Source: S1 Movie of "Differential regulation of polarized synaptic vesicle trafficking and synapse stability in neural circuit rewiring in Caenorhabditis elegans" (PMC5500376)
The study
The authors use C. elegans mutants and live imaging to study how DD GABAergic motor neurons rewire. In young larvae these neurons have synapses on the ventral side; during an early developmental molt these are taken apart and new ones form on the dorsal side, without overt change in the neuron's shape.

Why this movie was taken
It illustrates the assay used to follow synaptic vesicles in the DD commissure, the process linking the ventral and dorsal neurites, during rewiring. Green is SNB-1::GFP (GFP-tagged synaptobrevin), a synaptic vesicle marker. By the methods, animals are L2 larvae (14-18 h after hatching, 20 °C), anaesthetised with muscimol, and imaged on a spinning disc confocal in 5-6 slices covering the commissure, for 20 time points. The genotype of this animal is not stated. Single panel; printed labels mark the dorsal neurite side (upper end of the commissure) and the ventral neurite side (lower right). The clock runs from 00:00.000 to 00:29.032, read as about 29 s. No scale bar. Other green bodies are not identified.

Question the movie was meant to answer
Do labelled vesicles move along the commissure during rewiring, and if so, how and in which direction?

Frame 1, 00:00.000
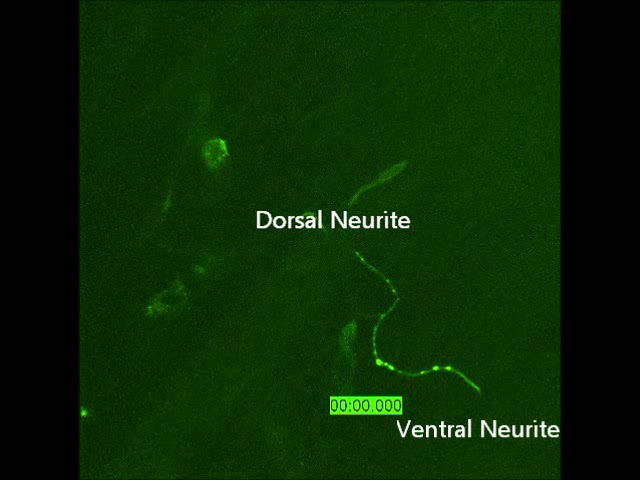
The DD commissure is the stretch of axon that carries presynaptic material between a DD neuron's ventral and dorsal neurites. In the newly hatched larva, DD neurons release GABA onto ventral muscle. During rewiring the ventral synapses are dismantled and dorsal ones assembled, while the neuron keeps its overall shape, so vesicles destined for the new sites have to pass along this thin process. From other work, kinesin-3 (UNC-104) carries synaptic vesicle precursors along axonal microtubules toward their plus ends, and dynein carries cargo back, so a vesicle cluster may run, pause or reverse.

SNB-1 spans the vesicle membrane, so its GFP tag reports where vesicles and their precursors are. At time zero the commissure is already loaded: SNB-1::GFP sits in discrete puncta, the brightest at the sharp bend midway, with smaller ones beside it and two more toward the ventral neurite. The dorsal half holds fainter, finer puncta. Each bright punctum is probably a cluster of vesicles, paused or stalled, and the weak signal between them could be single vesicles or SNB-1 in the plasma membrane.

This ventral-weighted distribution would fit cargo on its way dorsally, but one frame cannot show motion or direction. The next half minute tests which puncta move, and which way.

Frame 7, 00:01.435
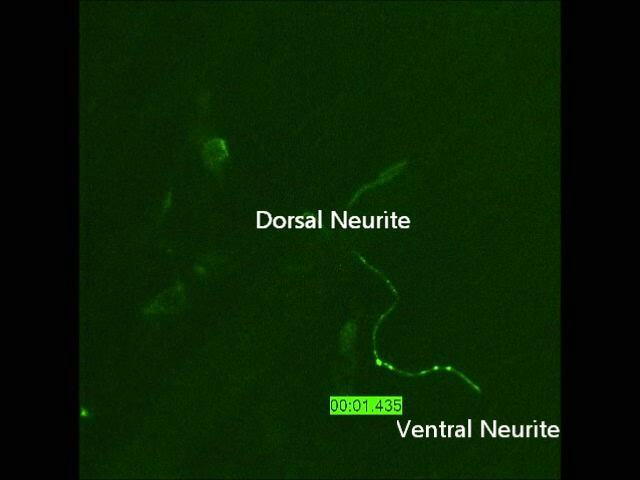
The large SNB-1::GFP clusters are holding their places over this first 1.4 s step. The bright cluster at the bend and the pair nearer the ventral neurite stay put, and so do the clearest puncta in the dorsal half. Kinesin-family motors walk at mean speeds of around 0.5-1.5 µm/s [PMC4199485], so cargo on a sustained run should have shifted visibly along the process. These clusters are therefore probably paused, perhaps because their motors are inactive, opposing motors are balanced, or the vesicles are held to one another or to the axon. One step cannot separate a brief pause from a lasting stall.

Fine signal beside the bend and at the dorsal end looks weaker, but other labelled bodies and the background dim too, so this is no evidence that vesicles left or SNB-1 was lost. Small, faint carriers could still be moving unseen between the clusters; no direction of transport is established yet.

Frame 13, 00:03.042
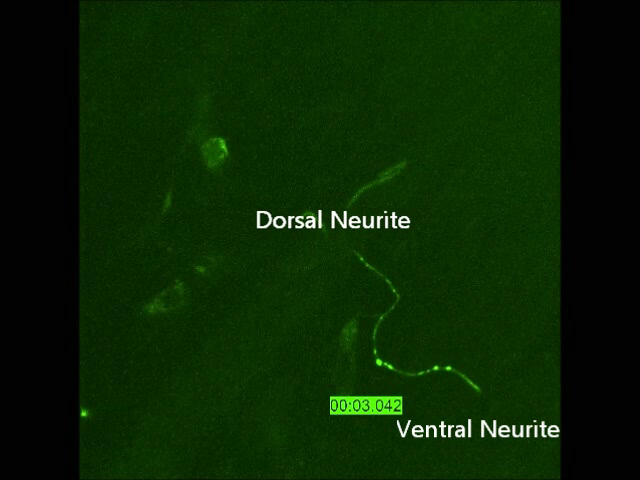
The large SNB-1::GFP clusters remain parked: the one at the bend, its smaller neighbour and the pair nearer the ventral neurite have now kept their places for 3 s. A pause that long makes a momentary motor hesitation less likely and fits vesicles that are held in place or whose motors are inactive or balanced, though 3 s is still short for calling it a lasting stall.

The finer material may be more mobile. Just on the bend side of the ventral pair, one elongated patch now looks like two smaller spots, and the faint puncta around the dorsal curve are arranged differently. Small carriers shifting a short way, or a loose group of vesicles separating, could do this, but so could a slight focus change, and no spot can be matched confidently enough to give a direction.

The signal recovers across unrelated bodies and background too, so the earlier dimming was indeed not vesicle loss, and this brightening is not new loading.

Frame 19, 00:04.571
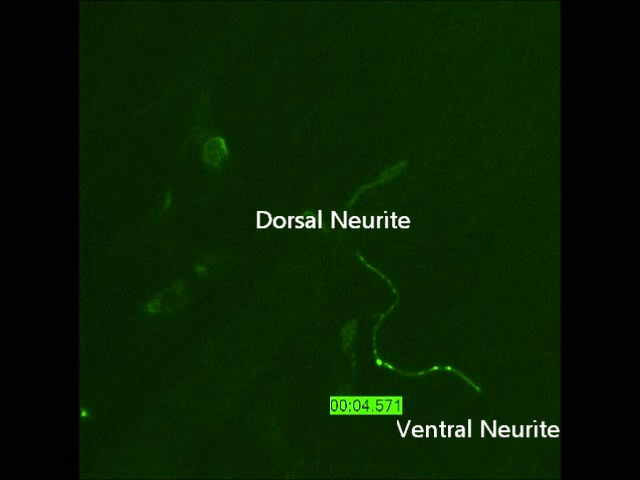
The large SNB-1::GFP clusters are still parked after about 4.6 s. The bright cluster at the bend and the pair nearer the ventral neurite hold their places, which further favours vesicles that are tethered or whose motors are inactive or balanced over a brief hesitation between runs.

The fine material remains ambiguous. Of the two small spots on the bend side of the ventral pair, the one farther from the pair persists, while the nearer one is no longer distinct and the adjacent cluster looks slightly drawn out toward it. A small carrier may have joined that cluster, which would be a short ventral-ward step, but the spot could equally have faded with the whole field, which dims again here along with unrelated bodies. The puncta around the dorsal curve also blur, and the process sits slightly differently there, so focus or slight body movement weakens the earlier hint that fine carriers were rearranging. No sustained run, and no net direction, is established yet.

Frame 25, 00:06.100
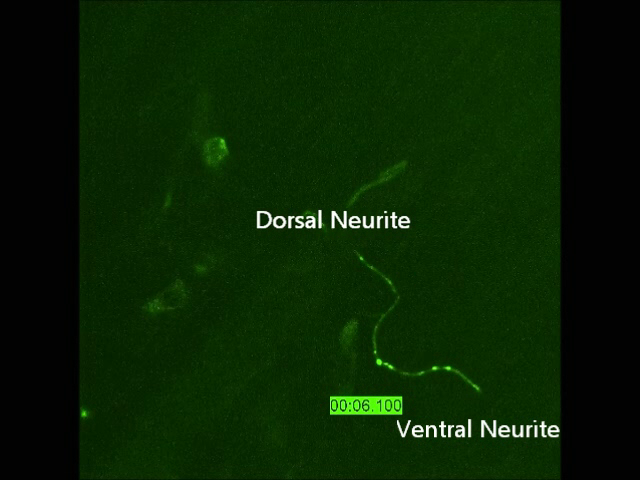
The commissure still holds its large SNB-1::GFP clusters in place: the one at the bend and the pair nearer the ventral neurite have stayed parked for 6 s, so most of the bright vesicle material is not in transit on this timescale.

The finer cargo shows more change. On the dorsal approach to the dorsal curve, a patch has roughly doubled in brightness while the punctum at the curve itself stays weak, so the patch is now the brighter of the two. A carrier pausing there, or vesicles bunching locally, could do this. A punctum near the dorsal end and signal at the ventral end of the visible process also stand out more. Unrelated bodies and background brighten too, so sharper focus or brighter signal may explain much of it, though uniform brightening would not raise one punctum and leave its neighbour weak. The spot on the bend side of the ventral pair remains, though relatively weaker, and the adjacent cluster is still drawn out toward it, leaving the possible merger unresolved.

At about 1.5 s between time points, a kinesin-3-driven vesicle could travel past its neighbours unseen, so the lack of a traceable run does not exclude fast transport.

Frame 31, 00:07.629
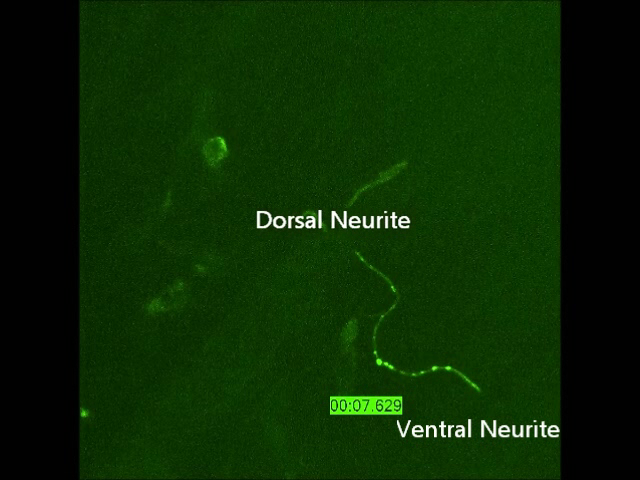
The commissure's fine SNB-1::GFP cargo now gives its clearest sign of movement, while the large vesicle clusters at the bend and near the ventral neurite stay parked at 7.6 s. The patch on the dorsal approach to the dorsal curve has gone, and a bright, slightly elongated punctum has appeared a little farther ventrally, reaching the weak punctum at the curve. A small carrier probably stepped ventrally by a little under half the ventral pair's spacing, as dynein, or kinesin on an oppositely oriented microtubule, could do. The old patch dispersing while vesicles gathered at the curve would look the same after a 1.5 s gap.

A second small spot also appears between the bend and the ventral pair, beside the one already there. It may be a newly paused carrier or vesicles separating from that spot. Background haze rises while some unrelated bodies soften, so focus may contribute, though uniform brightening would not raise one punctum and erase its neighbour. The two spots just ventral of the bend keep their places. One short step sets no net direction.

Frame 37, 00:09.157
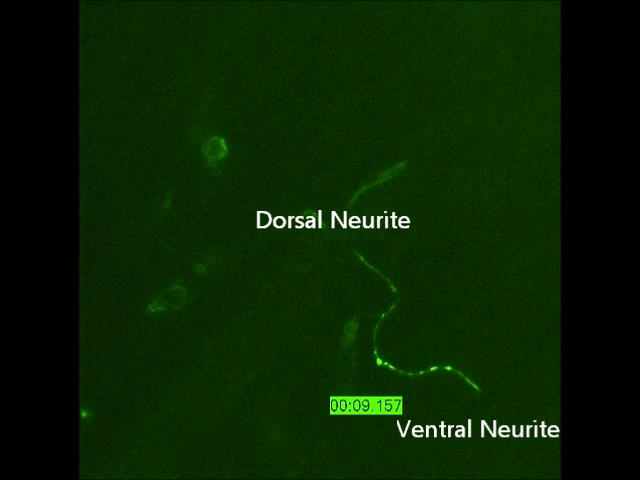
The large SNB-1::GFP clusters stay parked in the commissure past 9 s. The bend cluster and the ventral pair keep their sites, strengthening the case that most bright vesicle material is tethered or held by inactive or balanced motors.

The dorsal-curve punctum is still in place but fainter and less compact, as the whole field dims too, so its brightness may depend partly on focus. No signal returns at the patch's earlier site dorsal of it, so a short ventral step there remains likelier than a focus effect.

The bend-side member of the ventral pair is now clearly drawn out toward the bend. Vesicles joining or leaving could stretch it this way, although it also lengthened during the earlier dimming at 4.6 s, so focus or a small body shift could contribute. Its partner keeps its shape, which favours a real change in this one cluster. Of the two fine spots between it and the bend, the nearer keeps its site, while the farther is much weaker and lies slightly closer to the bend. No sustained run or net direction is established.

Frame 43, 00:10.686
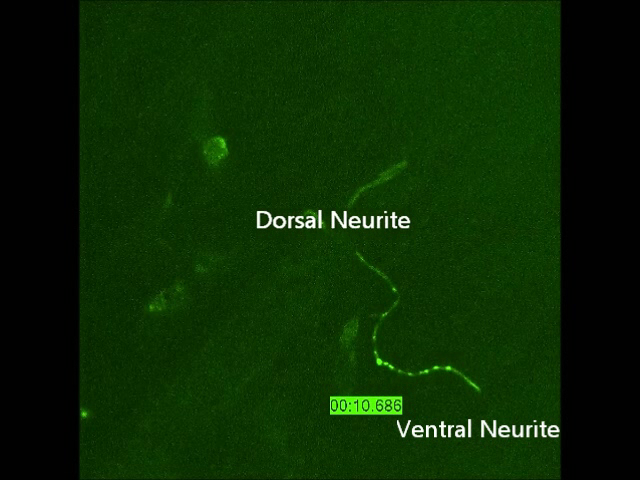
The bend-side member of the ventral pair has probably released a small vesicle group toward the dorsal side. Drawn out toward the bend at the last time point, this cluster is compact again at its old site and has lost SNB-1::GFP signal relative to its partner, while a bright new spot sits on its bend side, a little under the pair's spacing away. The faint spot slightly nearer the bend is still in place and too dim to have supplied it, so a ventral step from there is unlikely. The new spot gains more signal than the cluster loses, so whole-field brightening or other vesicles must add to it, and the 1.5 s gap hides the path.

The other large clusters stay parked at 10.7 s. In the dorsal half, the curve punctum has tightened, centred slightly ventral of where it first brightened, so the carrier that probably stepped there may have settled. The two spots just ventral of the bend also persist, suggesting that even some small vesicle groups pause for seconds. No sustained run is seen.

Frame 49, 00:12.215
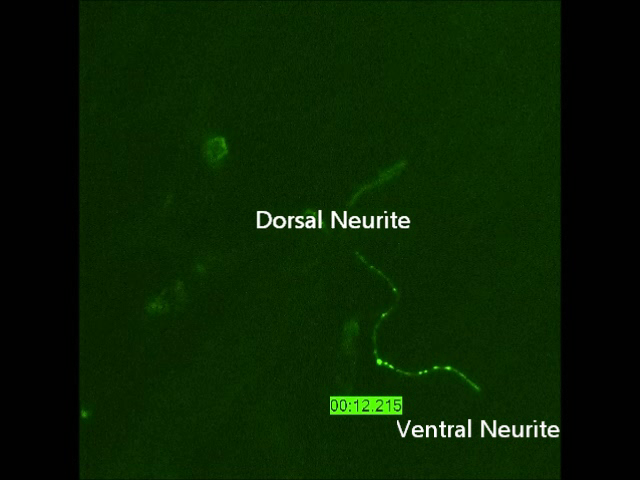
The vesicle group that probably left the ventral pair now looks divided between two places. On the bend side of the pair, the spot nearer the pair has weakened while the faint one beside it has strengthened to match it, so two distinct spots of similar SNB-1::GFP brightness now sit there. Their combined signal has hardly changed, so part of the group probably passed dorsally to join vesicles already paused at that site. The spot farther back toward the bend has faded, and a carrier stepping ventrally from it could also have contributed; neither path can be followed across the 1.5 s gap. The bend-side member of the pair remains weaker than its partner, as expected if it gave up vesicles, while the large clusters keep their places past 12 s.

In the dorsal half, the puncta at the curve and between the curve and the bend stand out although the field dims. Both sites were already occupied, so sharper focus or local bunching is likelier than arrival. Their persistence supports lasting pauses there. Net direction remains unresolved.

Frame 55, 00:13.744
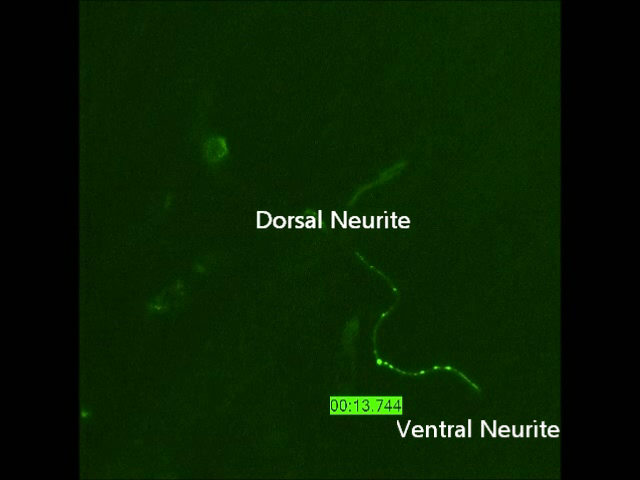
The commissure's small SNB-1::GFP groups keep rearranging on the bend side of the ventral pair, while its large clusters stay parked at 13.7 s. The two spots there have given way to one compact spot, close to where the bend-side one sat, with a fainter spot now slightly nearer the bend. The compact spot alone carries nearly the combined signal of the earlier two, so a group running off ventrally is unlikely. Either the ventral-side group joined its neighbour while a little cargo moved ahead, or both groups stepped a short way toward the bend. Both readings involve dorsal-ward movement, a first hint of direction, though vesicles redistributing within the groups could shift their bright centres.

In the dorsal half, the punctum between the bend and the dorsal curve keeps its site, as does the one at the curve. Their persistence makes real, paused vesicle groups more likely than a momentary focus effect.

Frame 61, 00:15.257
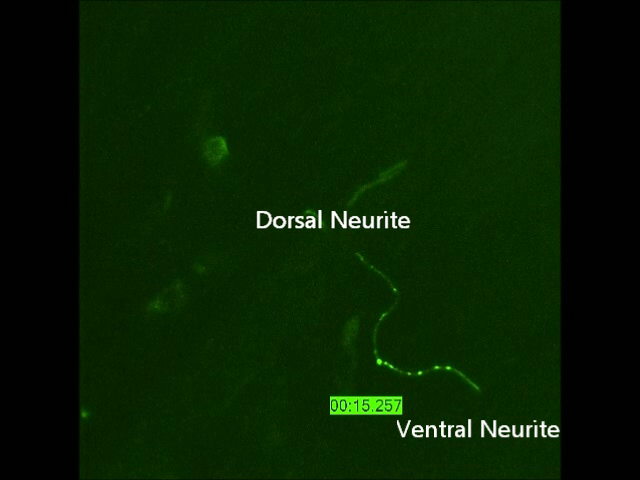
The small SNB-1::GFP groups between the bend and the ventral pair give the best hint so far of dorsal-ward movement. Both now sit nearer the bend: the fainter one has moved about half the ventral pair's spacing and become more distinct, and the compact one has edged about a fifth of that spacing. The bend cluster and ventral pair on either side hold their places, so a shift of the whole process is unlikely. The last interval's dorsal-ward reading therefore gains weight, though vesicles redistributing within each group could also move its bright centre.

The two groups moved by different amounts, so they are probably separate cargo rather than one linked train. If motors drive them, they probably make brief steps between pauses, perhaps against opposing motors or tethers.

In the dorsal half, the punctum between the bend and the curve looks more drawn out while the curve punctum stays, and signal gathers at the dorsal end. Vesicles could be loosening or arriving there, but a focus change is also possible as unrelated bodies change texture. No sustained run is seen.

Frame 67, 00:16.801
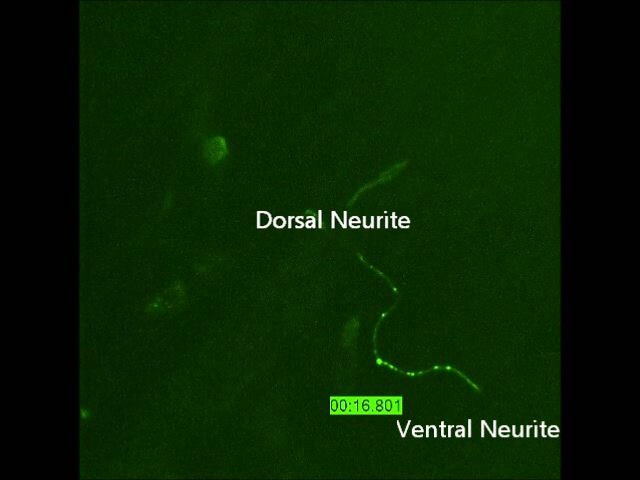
One small SNB-1::GFP group has very probably stepped dorsally again, strengthening the hint from the last interval. The compact spot on the bend side of the ventral pair now lies almost against its bend-side neighbour, having closed most of the gap between them, while that neighbour, the bend cluster and the ventral pair hold their places. A shift of the whole process would have moved them all, so this is real local movement. The step is a little over half the spacing within the ventral pair, larger than this group's previous one, which would suit motors making short runs between pauses.

The neighbour has not dimmed, so it is unlikely to have split to make the new spot. Faint signal remains near where the spot had been, but a small spot has sat at about that place since the start, so it may be vesicles already paused there rather than a remnant left behind.

In the dorsal half, the punctum between the bend and the curve is compact again at the same site, so its earlier loosening probably reflected focus. One small group's step does not establish net transport.

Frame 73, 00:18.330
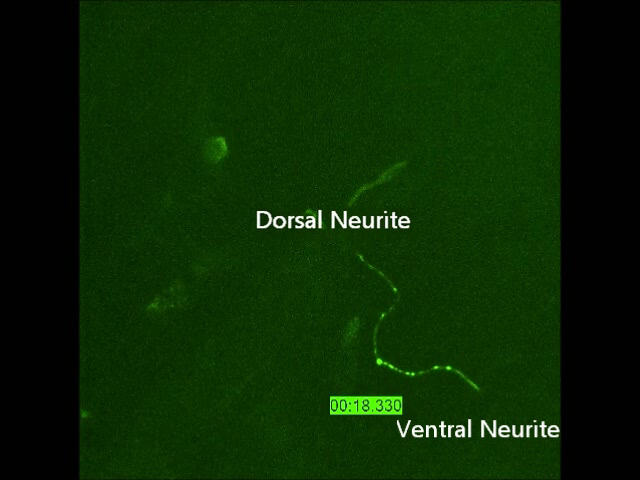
The pair of small SNB-1::GFP groups between the bend and the ventral pair has loosened, because its bend-side member has edged a little closer to the bend. The other member, the bend cluster and the ventral pair hold their places, so the whole process has not shifted. The move is only about a tenth of the ventral pair's spacing, so it is weak evidence for a further dorsal-ward step; vesicles redistributing within the leading group would look the same. The trailing group, which made the large step one time point ago, has paused. Groups moving at different times would fit unlinked carriers better than one carrier on a steady run.

The faint signal nearer the ventral pair is weaker although background haze has risen, so some of those vesicles may have dispersed or moved on.

In the dorsal half, the punctum between the bend and the curve is fainter and less compact, but it has sharpened again before, and unrelated bodies change texture too, so focus remains likely. The larger clusters stay parked at 18.3 s, and net transport is still unproven.

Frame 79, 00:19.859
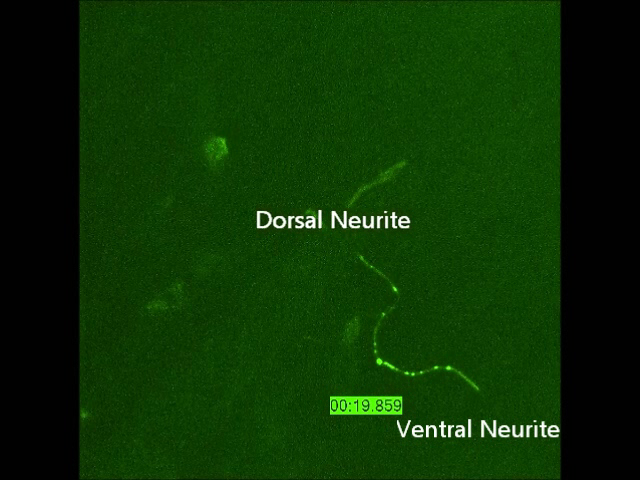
A pause site between the ventral pair and the two leading groups holds more visible cargo. A small SNB-1::GFP spot stands out there, exactly where fainter signal lay over the last two time points and where a small spot has sat from the start. It may be vesicles bunching or newly caught at that site, but the whole field is brighter too. The bend-side member of the ventral pair keeps its place and shape and weakens only slightly against its partner, so a fresh release from it is possible but not shown. The two leading groups hold their places, so their dorsal-ward stepping has paused.

Just ventral of the bend, the separate spots have blended into a nearly continuous streak, as if vesicles had entered or spread through the gap, though raised background could help fill it. Just dorsal of the bend, a small punctum stands out where signal had been weak, perhaps a newly paused carrier. The curve punctum is brighter and the one between it and the bend compact again, both at their old sites, so sharpness rather than loading may explain them. The large clusters stay parked.

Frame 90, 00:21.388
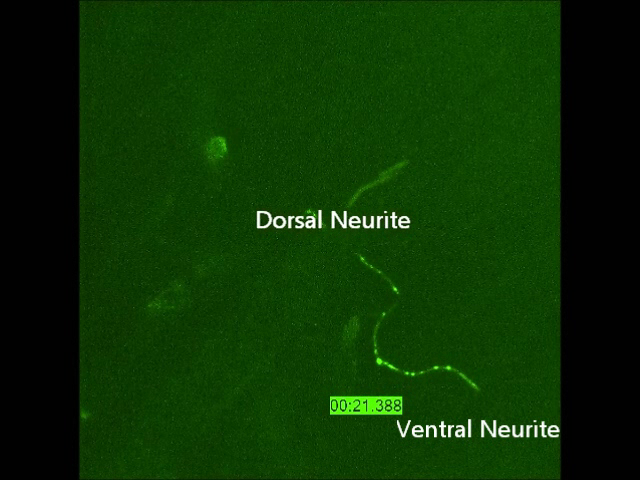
The small SNB-1::GFP spot between the ventral pair and the two leading groups has weakened but stays at its site. A small amount of cargo therefore persists at this pause point while its brightness varies, and nothing here shows a group running from the ventral pair. The two leading groups keep their sites, extending the pause in their dorsal-ward stepping to several seconds.

Just dorsal of the bend, the small punctum seen at the last time point is still present, which favours real paused cargo. Elsewhere, fine cargo stands out more along the stretch near the dorsal end and at the ventral end of the visible process, while a small spot appears beside the dorsal-curve punctum on its ventral side. Vesicles may be bunching locally or newly pausing there, but simultaneous sharpening at distant sites also fits a focus change. The large clusters remain parked at 21.4 s, so any transport still involves a minor, mobile fraction, with no net direction established.

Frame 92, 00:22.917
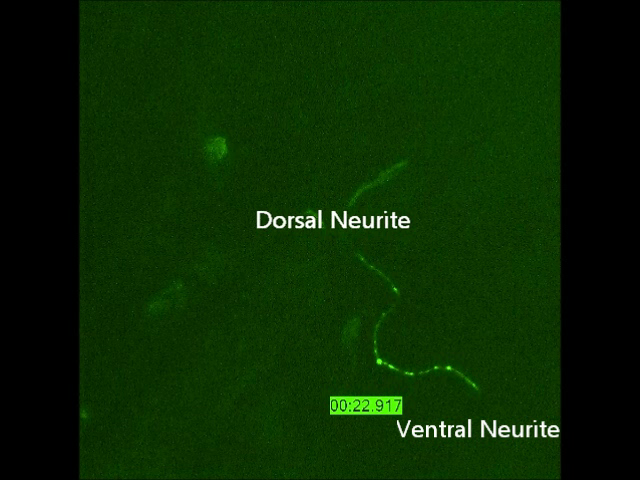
The two leading small vesicle groups, still between the bend and the ventral pair, have drawn together into one elongated SNB-1::GFP patch, a little brighter on its ventral side. The bend cluster and ventral pair hold their places, so the process has not shifted. The bend-side end of the patch has not moved, while the ventral-side one lies slightly closer to the bend, so the rear group has probably edged dorsally to narrow the gap. The shift is about a tenth of the ventral pair's spacing, so it adds little evidence for direction.

The bend-side member of the ventral pair weakens further against its partner, and faint signal now stretches from it toward the bend. More vesicles may be leaving it, but no distinct group appears and the field dims.

The fine cargo near the dorsal end and beside the dorsal-curve punctum fades as unrelated bodies and background dim, so focus or brightness explains its brief prominence better than new pausing. The large clusters stay parked at 22.9 s, and no sustained run is seen.

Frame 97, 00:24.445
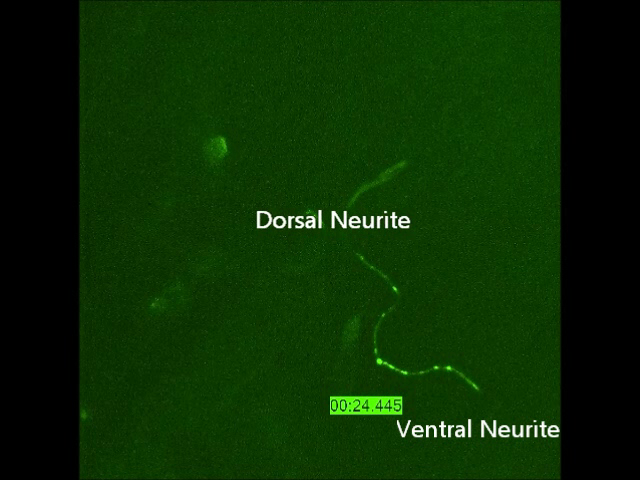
The two small vesicle groups between the bend and the ventral pair have very probably shifted dorsally and merged. Their elongated SNB-1::GFP patch has become a single spot close to where its bend-side end had been, with only faint signal trailing toward the ventral pair. The rear group's bright centre moved about half the ventral pair's spacing and the front one's rather less, while the pair and the bend cluster held their places, so the process itself did not slide.

The merged spot carries about the combined signal of the two earlier groups. The rear group therefore probably stepped forward to join the front one, as repeated short motor-driven runs would allow; had it dispersed or run off, about half that signal should have gone with it.

Dorsally, the curve punctum and the one between it and the bend sharpen at their old sites as the background brightens, so new loading is not indicated. The large clusters remain parked at 24.4 s, leaving net transport unproven.

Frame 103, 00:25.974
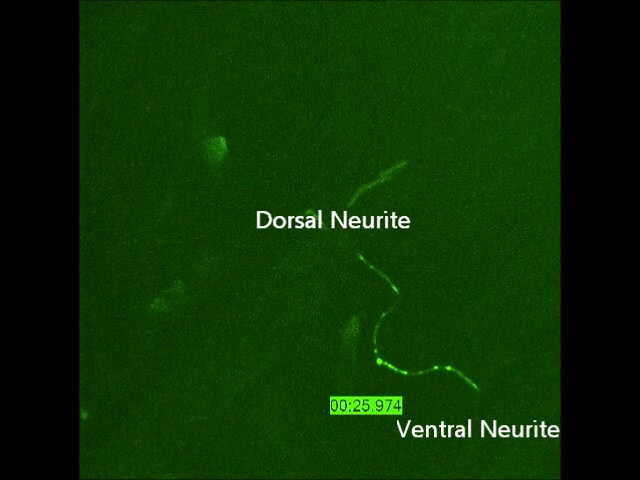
The small vesicle group between the bend and the ventral pair has paused again after its probable dorsal step. Its compact SNB-1::GFP spot keeps its site, with only faint signal trailing ventrally, so the bright centre has not slipped back. That persistence favours a real group settled there over a momentary brightening. The spot still holds more signal than either earlier group alone, in keeping with a merger. Stepping followed by a pause would suit motors that engage only briefly, or vesicles recaptured by tethers.

In the dorsal half, the curve punctum is more drawn out, the one between it and the bend is fainter, and a spot near the dorsal end stands out more. Vesicles could be spreading or arriving, but the process near the dorsal end also sits slightly differently and unrelated bodies change texture, so focus or slight body movement is the safer explanation. The large clusters remain parked at 26 s, and no sustained run is seen.

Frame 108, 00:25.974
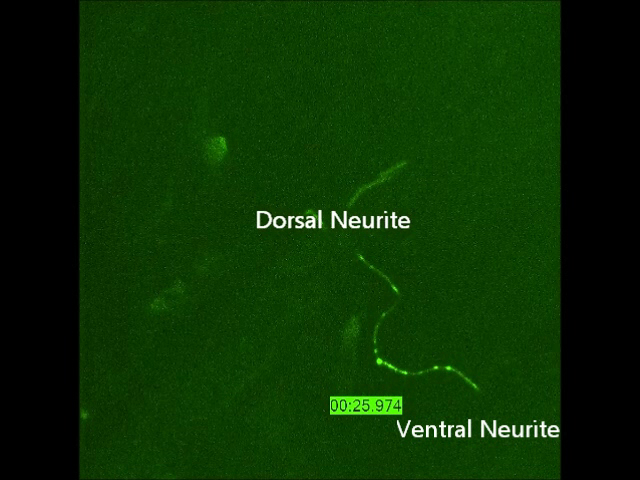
The clock still reads 25.974 s, so this is the same moment of the neuron held on screen, and the commissure shows no new vesicle behaviour. Every SNB-1::GFP group keeps its site, including the bend cluster, the ventral pair, the small group between them that probably stepped dorsally, and the puncta of the dorsal half. The slight softening of faint signal is no more than image noise.

Because no biological time has passed, this stillness neither lengthens the small group's pause nor strengthens the case that the large clusters are tethered or held by inactive or balanced motors. The next time point has to show whether that small group stays paused, steps toward the bend again or slips back. Net direction remains unproven.

